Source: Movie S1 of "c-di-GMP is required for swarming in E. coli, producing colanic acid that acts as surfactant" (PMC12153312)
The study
The authors ask how the signalling molecule c-di-GMP, and the enzymes that make it, affect swarming (collective movement over semi-solid agar) compared with swimming in E. coli. They use deletion mutants, gene expression data and tests of secreted polysaccharides.

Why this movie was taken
It is the wild-type (strain MG1655) reference for a matching movie of a mutant lacking dgcO, a gene for a c-di-GMP-making enzyme. Cells were inoculated on swarm agar (0.5% agar) and viewed after 4 h at 30ºC, with a cover glass placed on the edge of the colony. Phase contrast, 40x objective, no fluorescent marker; single panel. The methods give 10 frames per second and the legend says real time; the file has 100 frames, so probably about 10 s. No clock is printed. The scale bar reads 100 pixel; the methods give a 120 × 120 µm field at 1,004 × 997 pixels, but this file has different dimensions, so the scale in µm is unsure.

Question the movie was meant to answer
What do wild-type cells at and behind the edge do at this time, as a basis for comparison with the mutant?

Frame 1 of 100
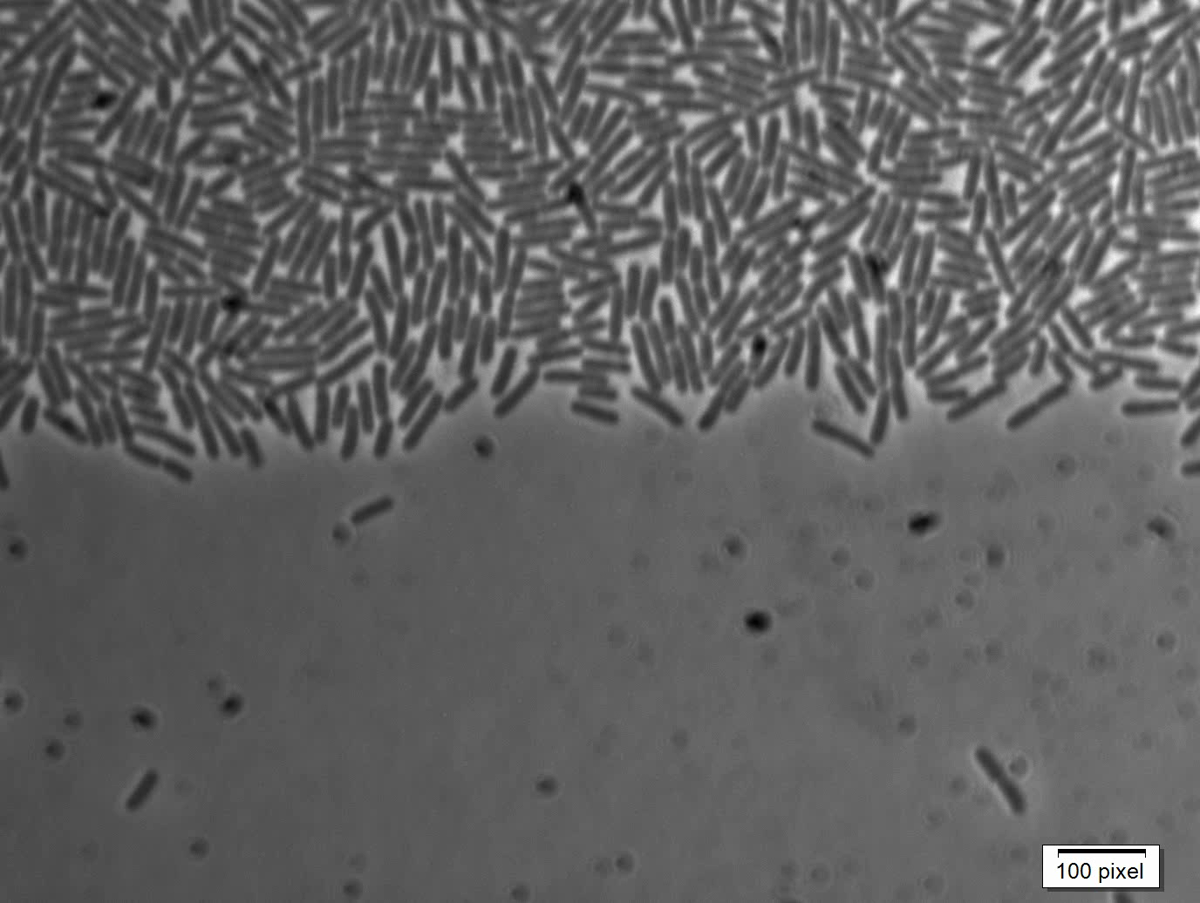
This is the rim of an E. coli colony on soft agar, where wild-type cells have had four hours to grow and prepare to swarm. Swarming is flagellar movement in a crowd. Cells draw water from the agar into a thin film, and their rotating flagella, invisible in phase contrast, push them and their neighbours through it. In E. coli generally, high c-di-GMP opposes this: it acts through YcgR to slow the flagellar motor and favours secretion of adhesive polysaccharides. The movie sets the wild-type baseline for asking what losing one c-di-GMP-making enzyme, DgcO, does at this stage.

At this moment the population is a crowded, mostly single layer of rods. Neighbours lie side by side in small patches whose directions differ, as expected when stiff rods grow and pack together; the colony as a whole has no common heading. Most cells are short, and several are paired end to end or pinched at the middle, which suggests recent or ongoing division rather than marked elongation. The front is ragged but compact, with only three well-separated rods ahead, perhaps scouts or cells displaced by the cover glass. One frame cannot show whether the cells are moving; packing alone fits either a motile swarm or a colony still in its lag before swarming.

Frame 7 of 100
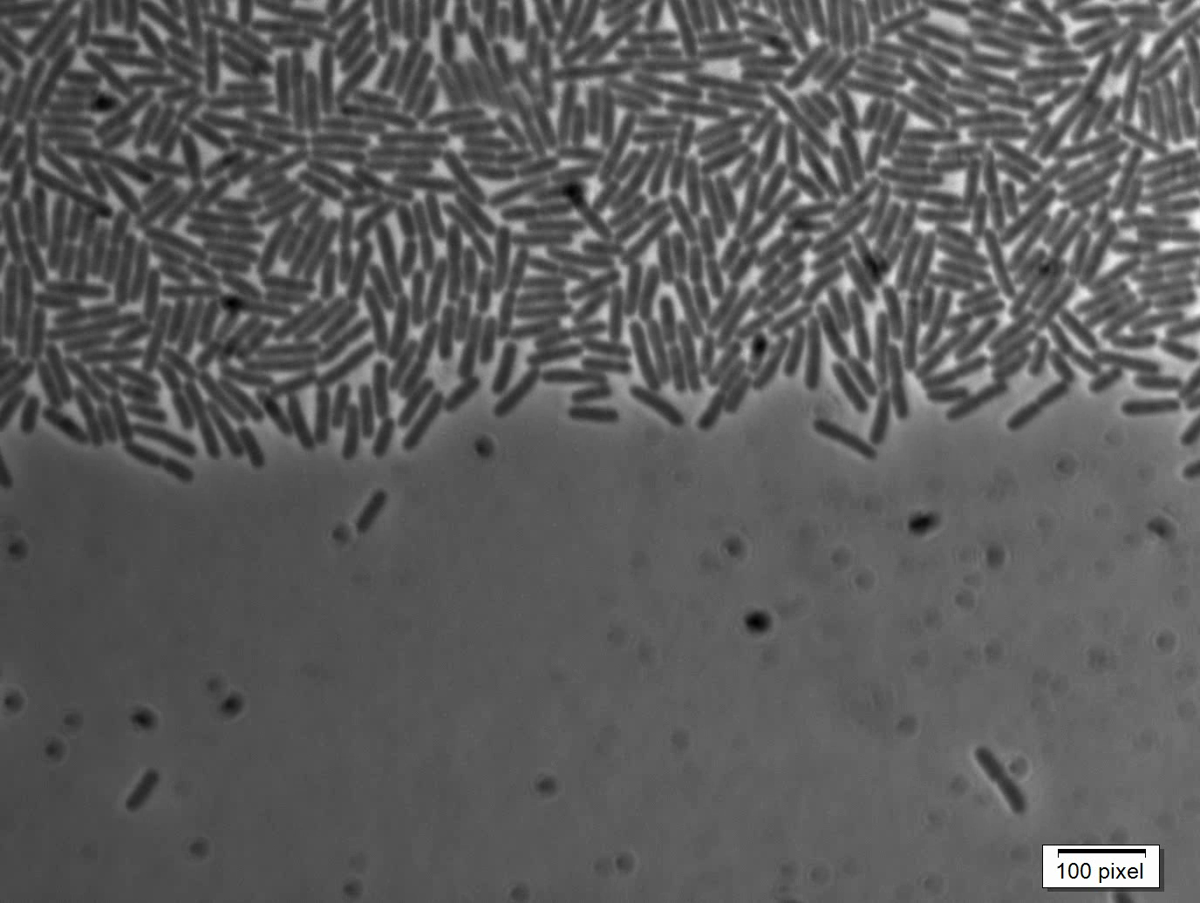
The colony is already motile, though not at its rim. In about 0.6 s, rods several cell lengths behind the edge slide past one another and turn, so side-by-side patches break up and re-form and gaps open and close between them. Growth, with doubling times of tens of minutes, is far too slow for this. Flagellar thrust is the likely source, with neighbours dragged along by contact and by the fluid between them, so a moving cell need not be propelling itself.

The outermost rows almost all keep their places and the front does not advance, which also rules out drift of the whole field. Probably the film thins there and capillary forces and friction pin the cells; the cover glass may add to this. One rim cell swings slightly. Of the three rods ahead, the nearest turns by roughly 30° without travelling, nearly all of it within about 0.2 s after a pause, and then holds. So abrupt a turn fits flagella acting on a cell that is held down better than Brownian rotation, which stays possible. The other two stay still, so they do not look like active scouts.

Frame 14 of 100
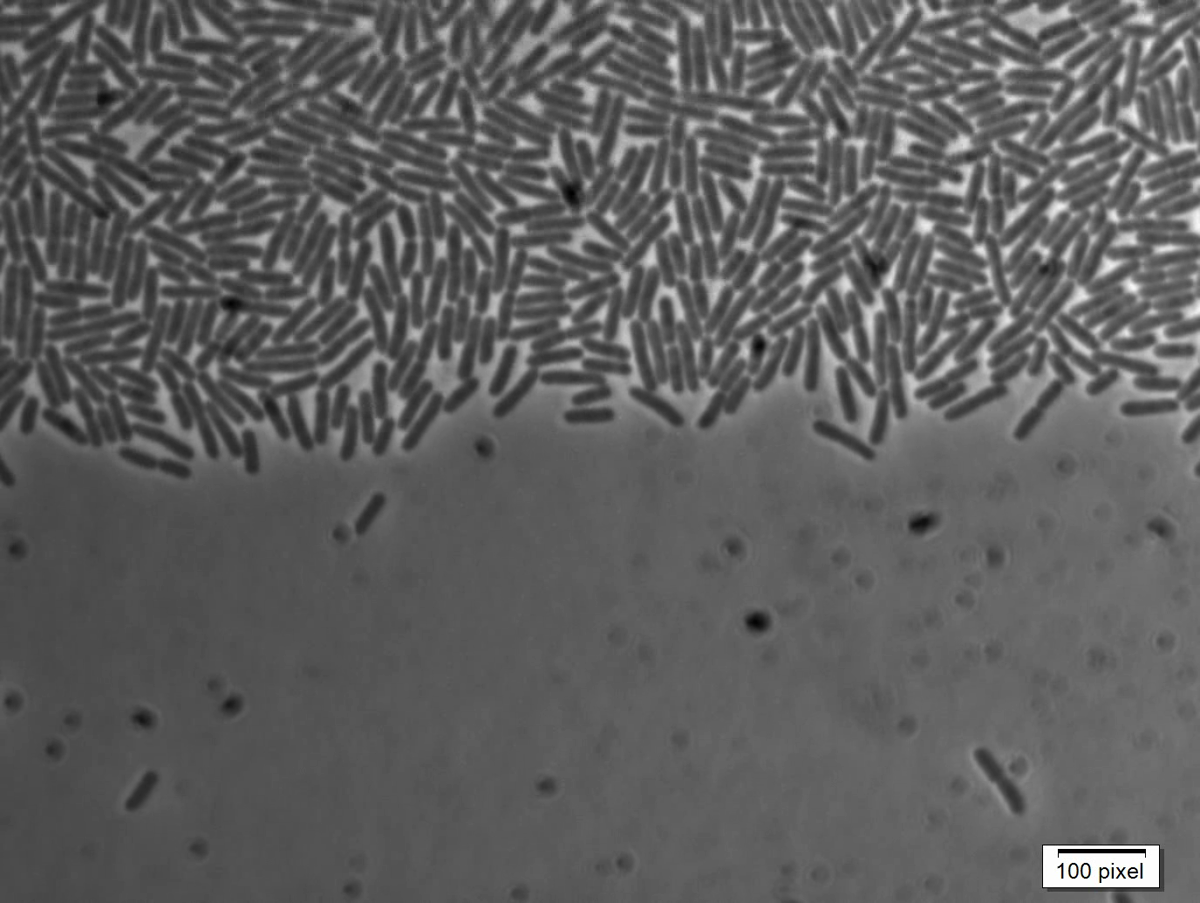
The colony keeps a mobile interior behind a nearly fixed border. Over about 0.7 s the deeper cells reorganise again: upright and crosswise rods well behind the rim give way to patches sharing a diagonal direction, and one gap there widens and then fills within a few tenths of a second. Side-by-side contact probably steers neighbours into alignment, then collisions split the patches. This is local swirling and exchange, with no net outward flow.

Most cells nearer the edge, several rows deep in places, keep the same neighbours, so thrust from behind is not moving the border. Yet they are not uniformly stuck: a joined pair at the rim pivots as one unit, two other edge rods swing more upright, and an end-to-end pair bends at its junction. Flagella or pushes from neighbours could turn them while surface tension holds them in. The nearest isolated rod has almost stopped turning, so its earlier pivot was not sustained.

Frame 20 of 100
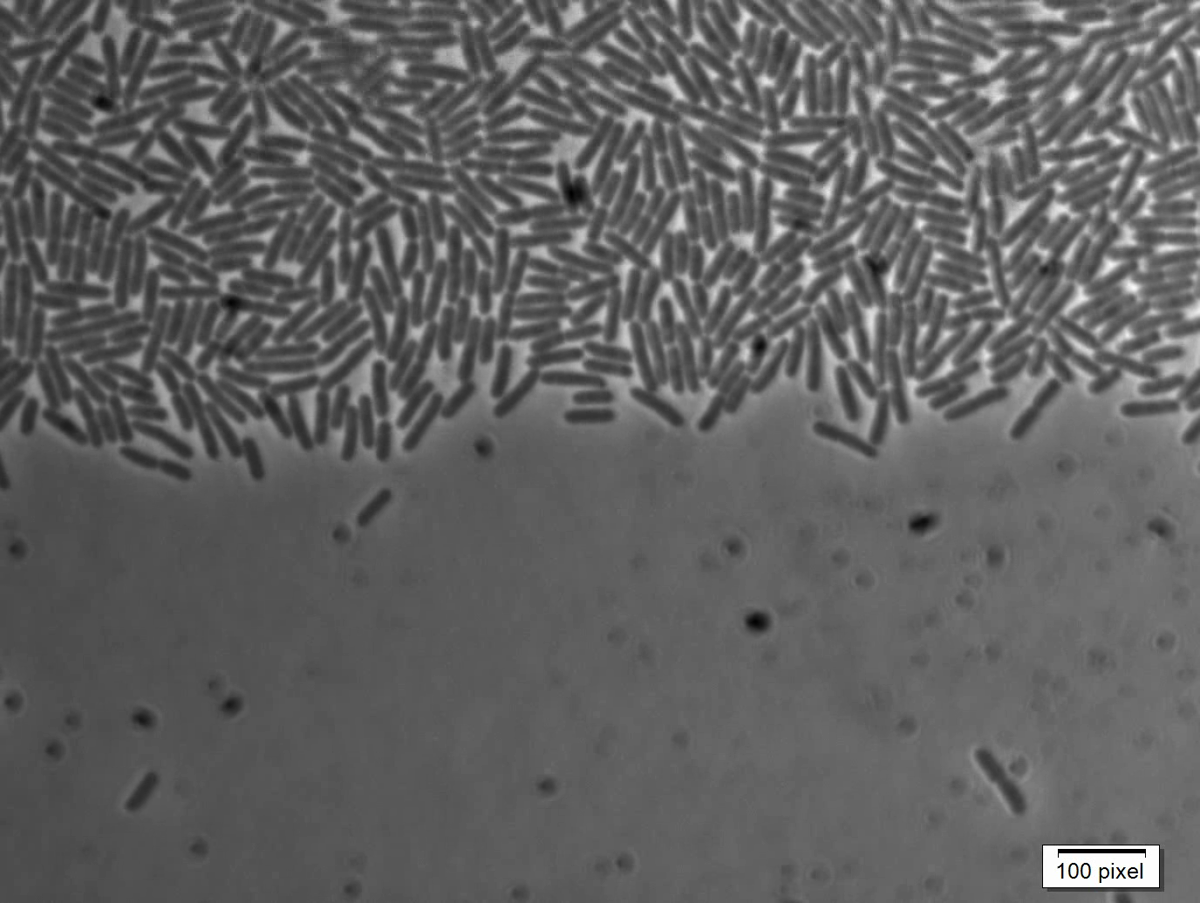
The swarm still churns without spreading, and the depth of its quiet margin looks uneven. Over about 0.6 s, deeper rods again swap neighbours: crosswise and upright stacks give way to oblique files, and on the left side one group briefly fans out around a point, as stiff rods do where differently directed patches meet. On that side, cells keep their neighbours for roughly five to six cell lengths behind the rim. Near the middle of the front, rods slide and turn within about three to four cell lengths of it. Perhaps the film is deeper there, or those cells have stronger flagellar drive; phase contrast cannot separate these.

The border itself still holds. One protruding rod tilts and shifts slightly outward and another swings more upright, but neither leaves. The nearest isolated rod keeps its heading for most of the interval, then swings back roughly 10°, opposite to its first pivot, and still does not swim away. A reversal is not what a steady torque on a tethered cell would give; intermittent thrust, small local flows or thermal motion could each do it.

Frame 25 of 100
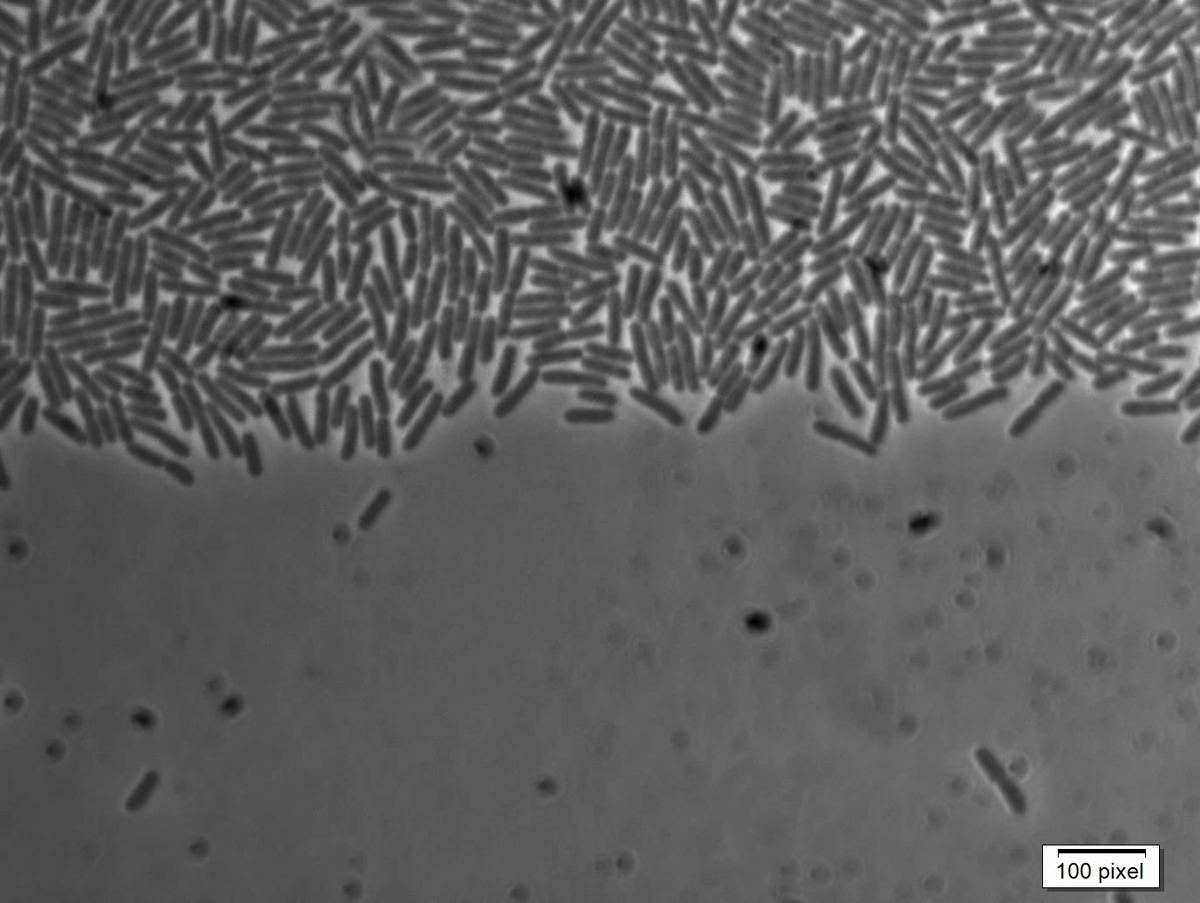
The swarm's moving layer keeps remixing its contacts, so the patterns in it last only tenths of a second. On the left the fan of rods breaks up and is replaced by upright and crosswise groups, while a gap below it closes within about 0.1-0.2 s. On the right, a small opening fills with a stack of upright rods that then spreads apart. Active cells probably supply the thrust, while contact between rods repeatedly builds and breaks alignment.

The contrast across the front remains: near the middle, most rods keep their neighbours for only about three to five cell lengths behind the rim, against about four to six on the left. A difference that outlasts the patterns around it suggests a local condition, such as film depth or how tightly the outer rods are wedged, more than chance. At the rim, one rod with free space beside it tilts noticeably late in the interval but stays attached to the group, and the border does not advance. The nearest isolated rod swings back a few degrees in its original direction.

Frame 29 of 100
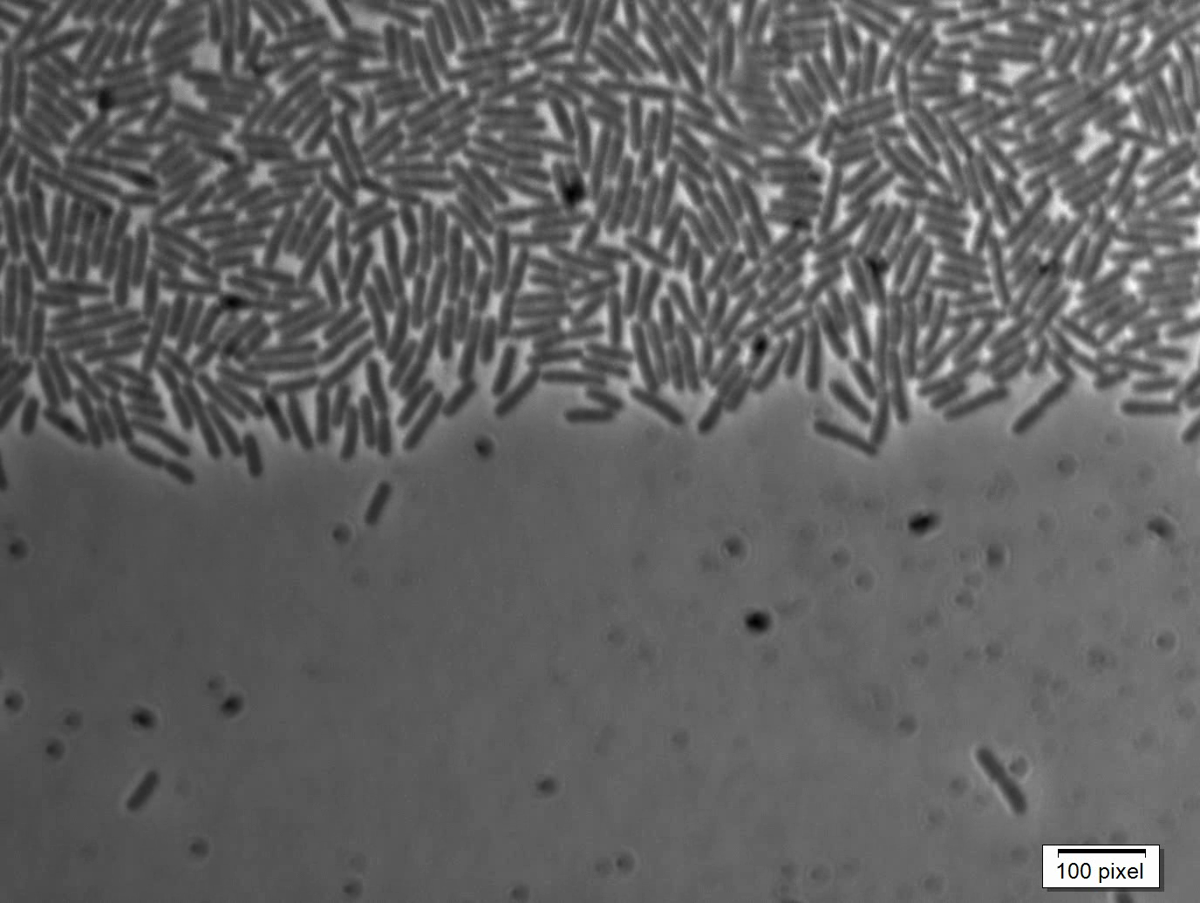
The swarm keeps its thrust-driven mixing in the deep layer, and the quiet margin near the middle reaches about four to five cell lengths behind the rim in this short interval, nearly the left side's depth. There a crosswise stack keeps its neighbours for the whole 0.4 s, while the upright rods just behind it give way to oblique files. Wedged rods probably resist the push of moving ones, so jamming as well as film depth may set the limit. On the left, deep cells part to leave two gaps, a sign that the moving layer has room to exchange places.

Edge cells use the little space they have by turning. The rod that had begun to tilt swings roughly 15-20° further in the first 0.1-0.2 s, then stops, probably against a neighbour; a short rod elsewhere on the rim also tilts and holds. The nearest isolated rod turns about another 10°, mostly within 0.2 s, and shifts slightly toward the colony, with no neighbour pushing it. Flagella or local fluid flow could do this. The border still does not advance.

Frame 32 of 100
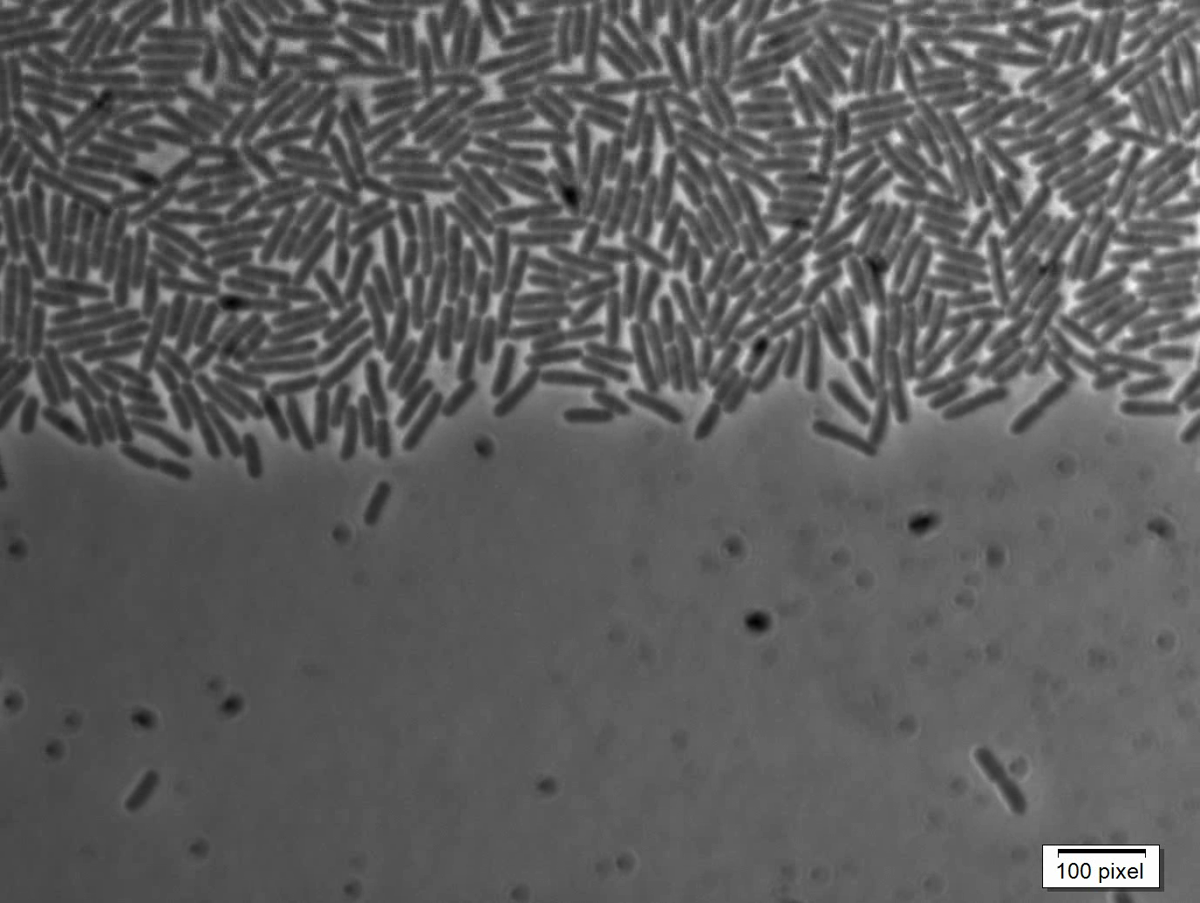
The swarm's mixing stays confined to its deep layer, where cells pass free space around rather than pushing outward. Over about 0.3 s, the two gaps on the left shrink or close as rods slide into them, and a new gap opens nearby beside a long oblique rod. Farther right, a deep opening also fills. With so little room, a rod can probably move only when a neighbour vacates a place, so openings are both the result of flagellar thrust and what lets the next cells move.

Nearer the rim, rods keep their neighbours for roughly five cell lengths both on the left and near the middle, where the crosswise stack persists. That supports wedging as one brake, though a thinner film would look the same. At the rim, a joined pair turns only slightly and the border holds. The nearest isolated rod now stays essentially still; its turning looks intermittent, which fits weak or obstructed drive but does not exclude small local flows.

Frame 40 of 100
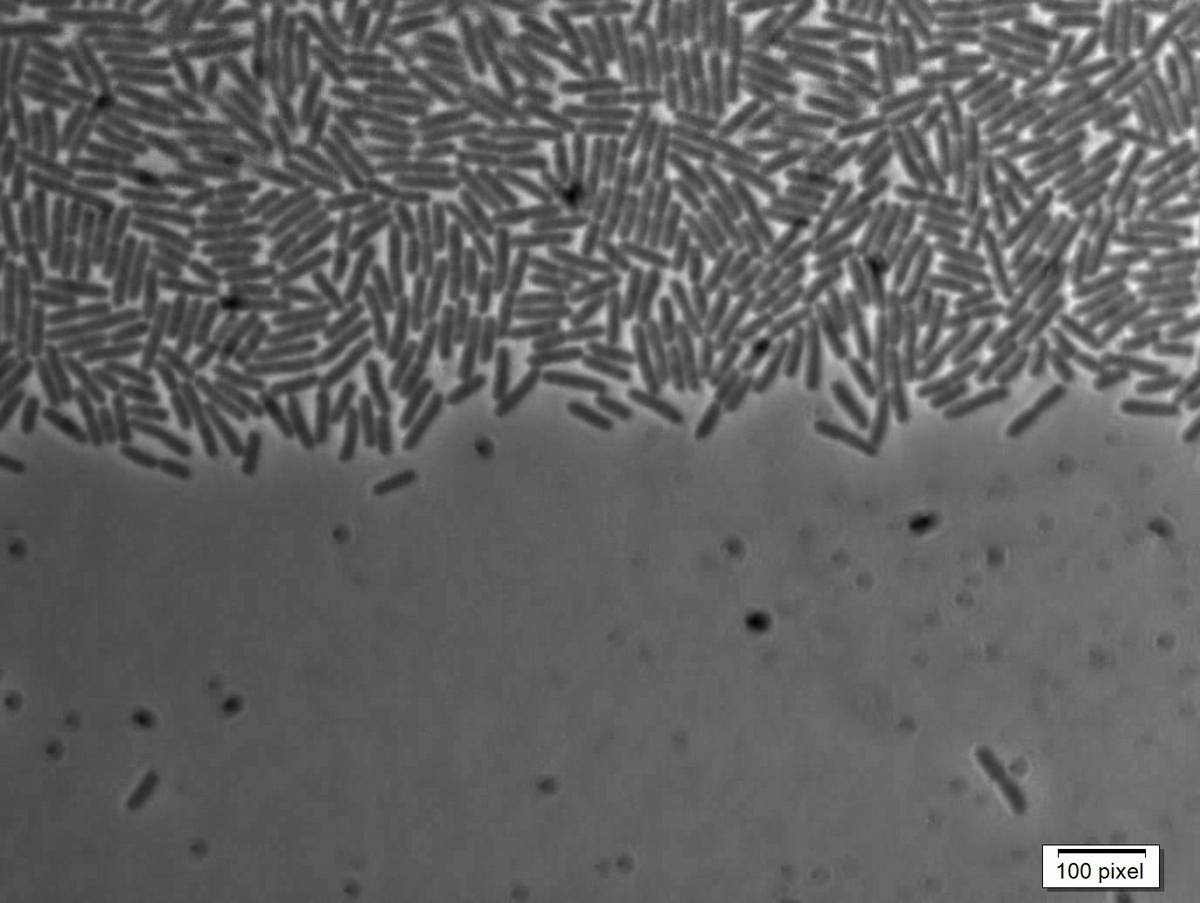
The swarm's edge cells now move more freely, though still without spreading outward. The nearest isolated rod turns roughly 40° and travels about half its length toward the colony in two bursts separated by a pause: early, it shifts inward while turning about 15°; at the very end it shifts again and turns about 25°. With no neighbour touching it, thermal motion could account for some turning, but repeated shifts toward the colony better fit flagellar pushes or flow drawn by the swarm. There must be enough liquid near the rim for this. The other two rods stay fixed.

At the rim, one crosswise rod tilts about 25-30° within 0.2-0.3 s and then holds, and a few others swing, including one at the far left. Most of the next rows keep their neighbours. Deeper, a gap opens beside an upright stack and fills within about 0.4 s, while that stack survives: even inside the moving layer, aligned groups can briefly hold together as cells flow around them.

